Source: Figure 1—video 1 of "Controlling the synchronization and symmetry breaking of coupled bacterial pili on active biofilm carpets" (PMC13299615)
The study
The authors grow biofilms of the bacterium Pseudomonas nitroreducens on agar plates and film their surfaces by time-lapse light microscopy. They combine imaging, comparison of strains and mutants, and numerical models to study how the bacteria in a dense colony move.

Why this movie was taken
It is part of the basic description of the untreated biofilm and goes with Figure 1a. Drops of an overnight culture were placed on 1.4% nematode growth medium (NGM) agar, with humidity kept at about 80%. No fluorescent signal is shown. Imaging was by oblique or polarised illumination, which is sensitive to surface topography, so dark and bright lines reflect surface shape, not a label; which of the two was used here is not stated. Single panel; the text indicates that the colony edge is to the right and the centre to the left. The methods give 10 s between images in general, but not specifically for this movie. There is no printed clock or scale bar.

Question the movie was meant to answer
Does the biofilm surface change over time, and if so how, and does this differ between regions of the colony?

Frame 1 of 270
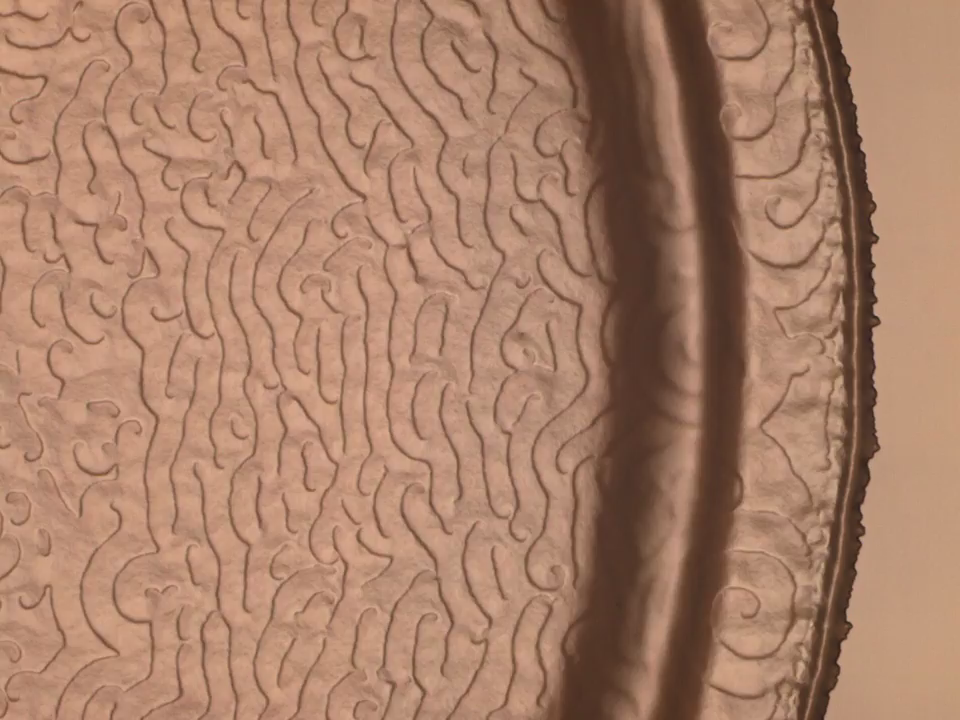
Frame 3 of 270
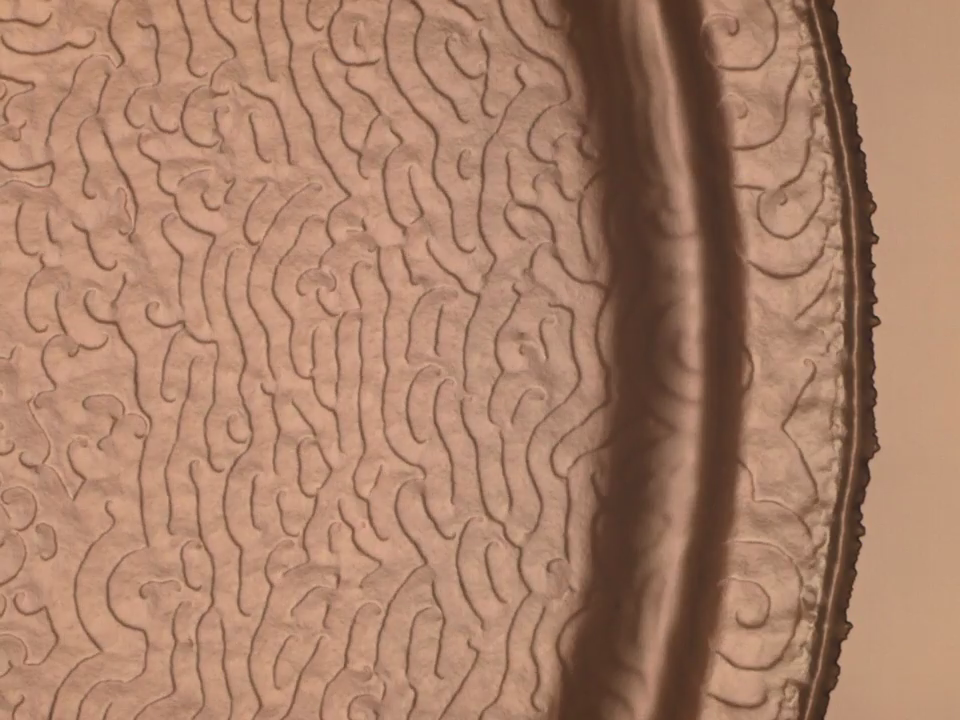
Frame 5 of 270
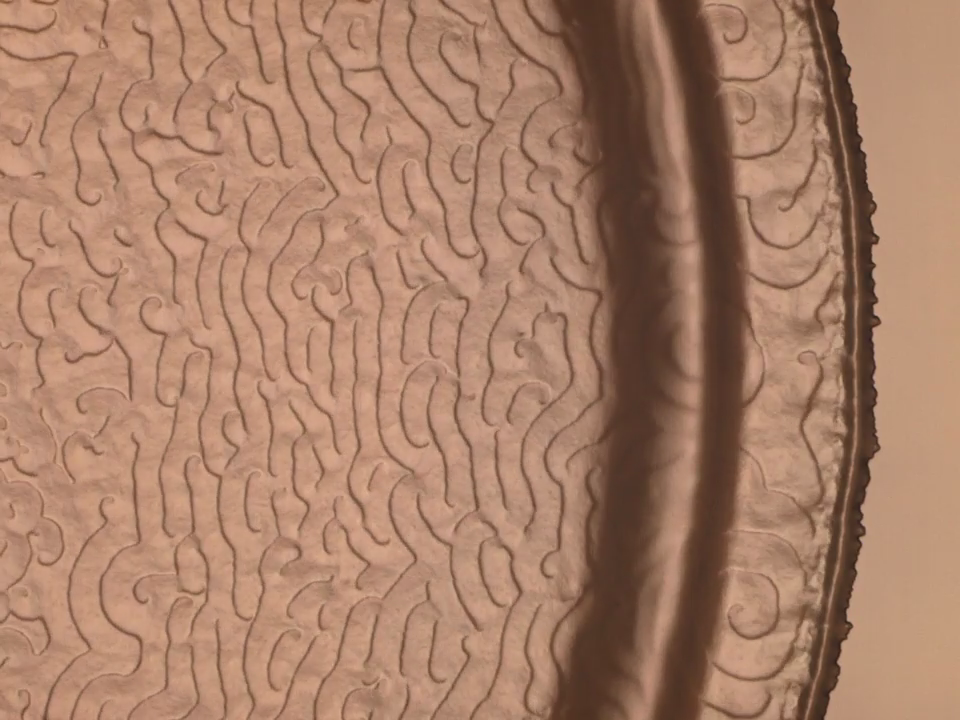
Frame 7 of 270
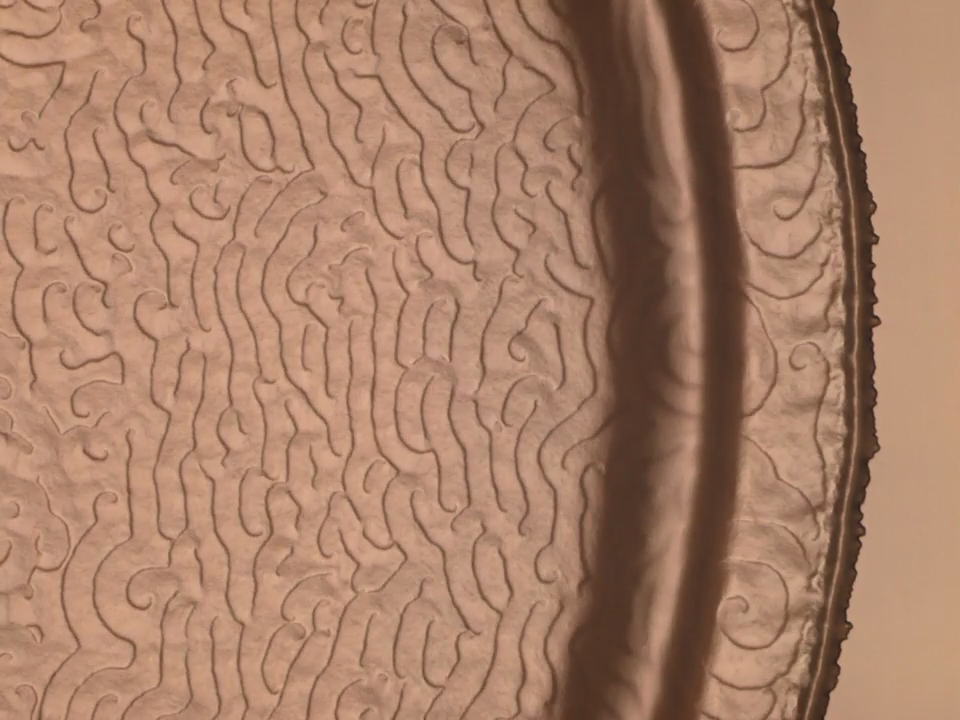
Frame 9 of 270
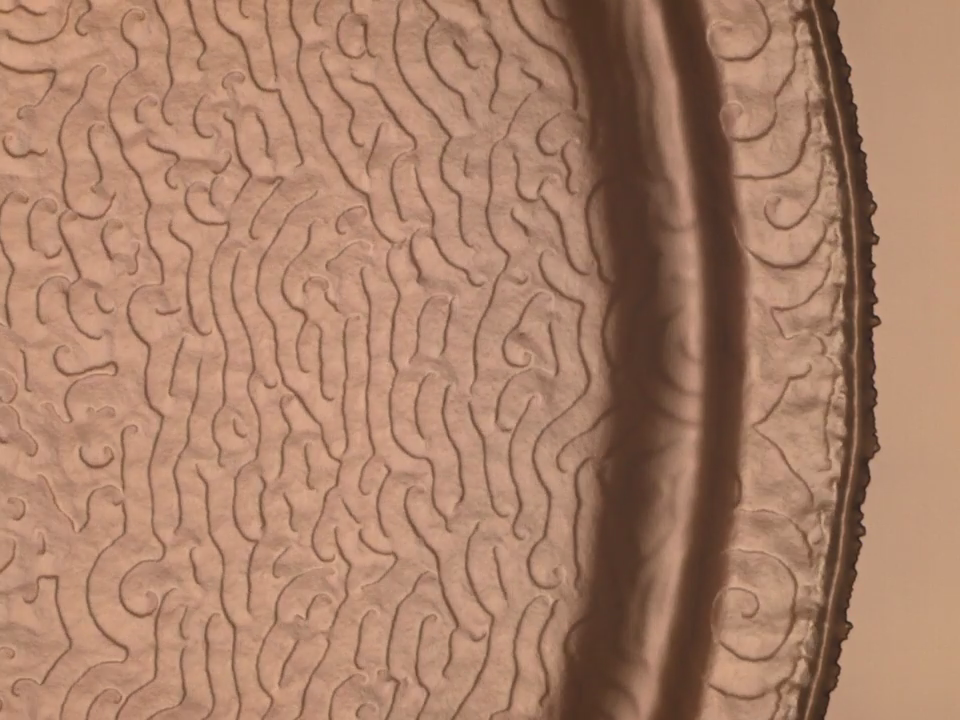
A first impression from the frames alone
A small, faster rotor captures territory from a slower ridge source. In frames 7-56 a loop swells from the ridge flank and meets a small hooked rotor midway across the zone. At matched phases the meeting point shifts toward the ridge (frames 70-140). The loop last bulges out around frame 171, and from about frame 200 the rotor's coil reaches the ridge. The notes estimate about 77 s per cycle for the rotor and 84-85 s for the ridge source, assuming 10 s per frame. In excitable and oscillating media, the faster source is known to gain ground at each collision. That frequency difference is the cause here is an inference.

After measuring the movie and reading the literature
Faster edge spiral pushes back slower ridge waves
In one film of a living bacterial surface, a spiral wave near the edge that beats about 9% faster than a wave source on the neighbouring ridge gained ground at their one shared collision line until the ridge's waves no longer entered the outer zone, although the ridge source itself kept beating.

The outer rim of this Pseudomonas nitroreducens colony carries surface waves made by bacteria lifting and falling in turn. In one stretch two sources face each other: a patch on the ridge sends out a loop each cycle, and a small spiral turns near the margin. Their waves annihilate in a sharp cusp.

What was not tested comes first. Nobody slowed or sped up either source, so frequency as the cause is inferred. The case is one collision line in one colony, and it was not established in any of five other movies opened; the one tested gave an inconclusive result.

The observation holds. The cusp moves toward the ridge and leaves the visible zone by about frame 200. It travels from x=784 to about 748 in 22 cycles, a mean of 1.5 px per cycle on three neighbouring rows. A ridge-edge pixel changes from 8.5 to about 7.6-7.9 frames per cycle after it is overrun, and slow territory in the rim box falls from 25% to none. Radial stage drift is absent.

The interpretation is supported for that line. The spiral's period is 7.7-7.8 frames, the ridge's 8.4-8.6. The difference and a wave speed near 5 px per frame predict about 1.7 px per cycle. The mean fits, the time course does not: the drift is 2.2-2.3 early and only 0.5-1.1 late, when the crest period would predict 1.6-2.1. A moving spiral core may add to the early drift, but the core is still from frame 136 while the line keeps retreating.

Neighbouring lines give mixed support. The upper spiral also advanced on the ridge patch. The rotor gained on the slower lower spiral at 0.6-1.0 px per cycle after frame 106, and its line with the upper spiral stood still while their periods were indistinguishable. But before that the lower line moved the wrong way, and the upper line jumped 14 px, more than frequency predicts.

The ridge source is displaced from the rim, not extinguished: its crest still emits inward waves at about 8.6 frames at the end. Times in seconds assume 10 s per frame, given only generally in the methods.

The paper already says that fast waves come to dominate in simulation and that waves run from fast to slow regions, and it plots the period gradient. Dictyostelium centres are taken over in a comparable way. What remains new is one measured takeover between two natural sources: a new example of a known rule, of moderate interest.

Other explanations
1. The rotor core walks toward the ridge and carries the line (0.07 as sole cause). For: centroid x about 819-823 early, 804-810 late, though early values mix several cores; a moving core would also help explain the faster early drift. Against: the core stays near (805,364) from frame 136 while the line still moves.

2. The ridge source weakens or stops (0.05 as sole cause). For: crest period lengthens slightly, 8.4 to 8.6. Against: the crest fires to the end.

3. Drift, focus or spliced frames (0.01). Against: no radial shift, steady brightness and frame differences.

4. Equal periods with unequal wave speeds (below 0.01). Against: equal periods give a fixed line; cycle counts differ by 1.7.

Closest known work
PMC13299615 (opened), the nearest: the source paper. Same: faster regions dominate, waves run from fast to slow, period gradient plotted. Differs: no measured collision line between two experimental sources. What is left as new is only that measurement, for one line.

PMC10027319 (opened at passages): Dictyostelium cAMP waves. Same: spirals come to dominate as frequency rises, and a signalling centre whose pulses are missed is 'taken over' by another set of periodic waves. Differs: chemical signalling in amoebae.

PMC2699541 (abstract only): where spirals arise in Dictyostelium; no collision-line drift in the part seen.

Established knowledge, not checked in a paper here: the higher-frequency source gains ground in excitable and oscillatory media. Liu et al. 2024 on P. aeruginosa spiral waves, cited by the source paper, was not found by search and was not opened.

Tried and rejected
Free-slope tent fits for the apex: unstable early, meaningless after about frame 200; ridge-side slopes unusable. Singularity centroids: early values mix several cores. Phase-gradient sign changes: many spurious crossings where contrast flips. Ridge-edge period in later thirds: mixes pixels before and after capture. Target area in fig 3-video 1: not a working measure. Area fell from 17871 to 14854 while the core was still faster, was small (2331, 3832) in two windows with a faster core, and large (16300, 22345) in two windows with a slower core; sampling was about 2.45 kept frames per cycle. My first version counted this as a partial repeat; that is withdrawn. It also omitted the early jump of the rotor/upper line and claimed that the ridge separates two frequency domains; the jump is now reported and the claim dropped.

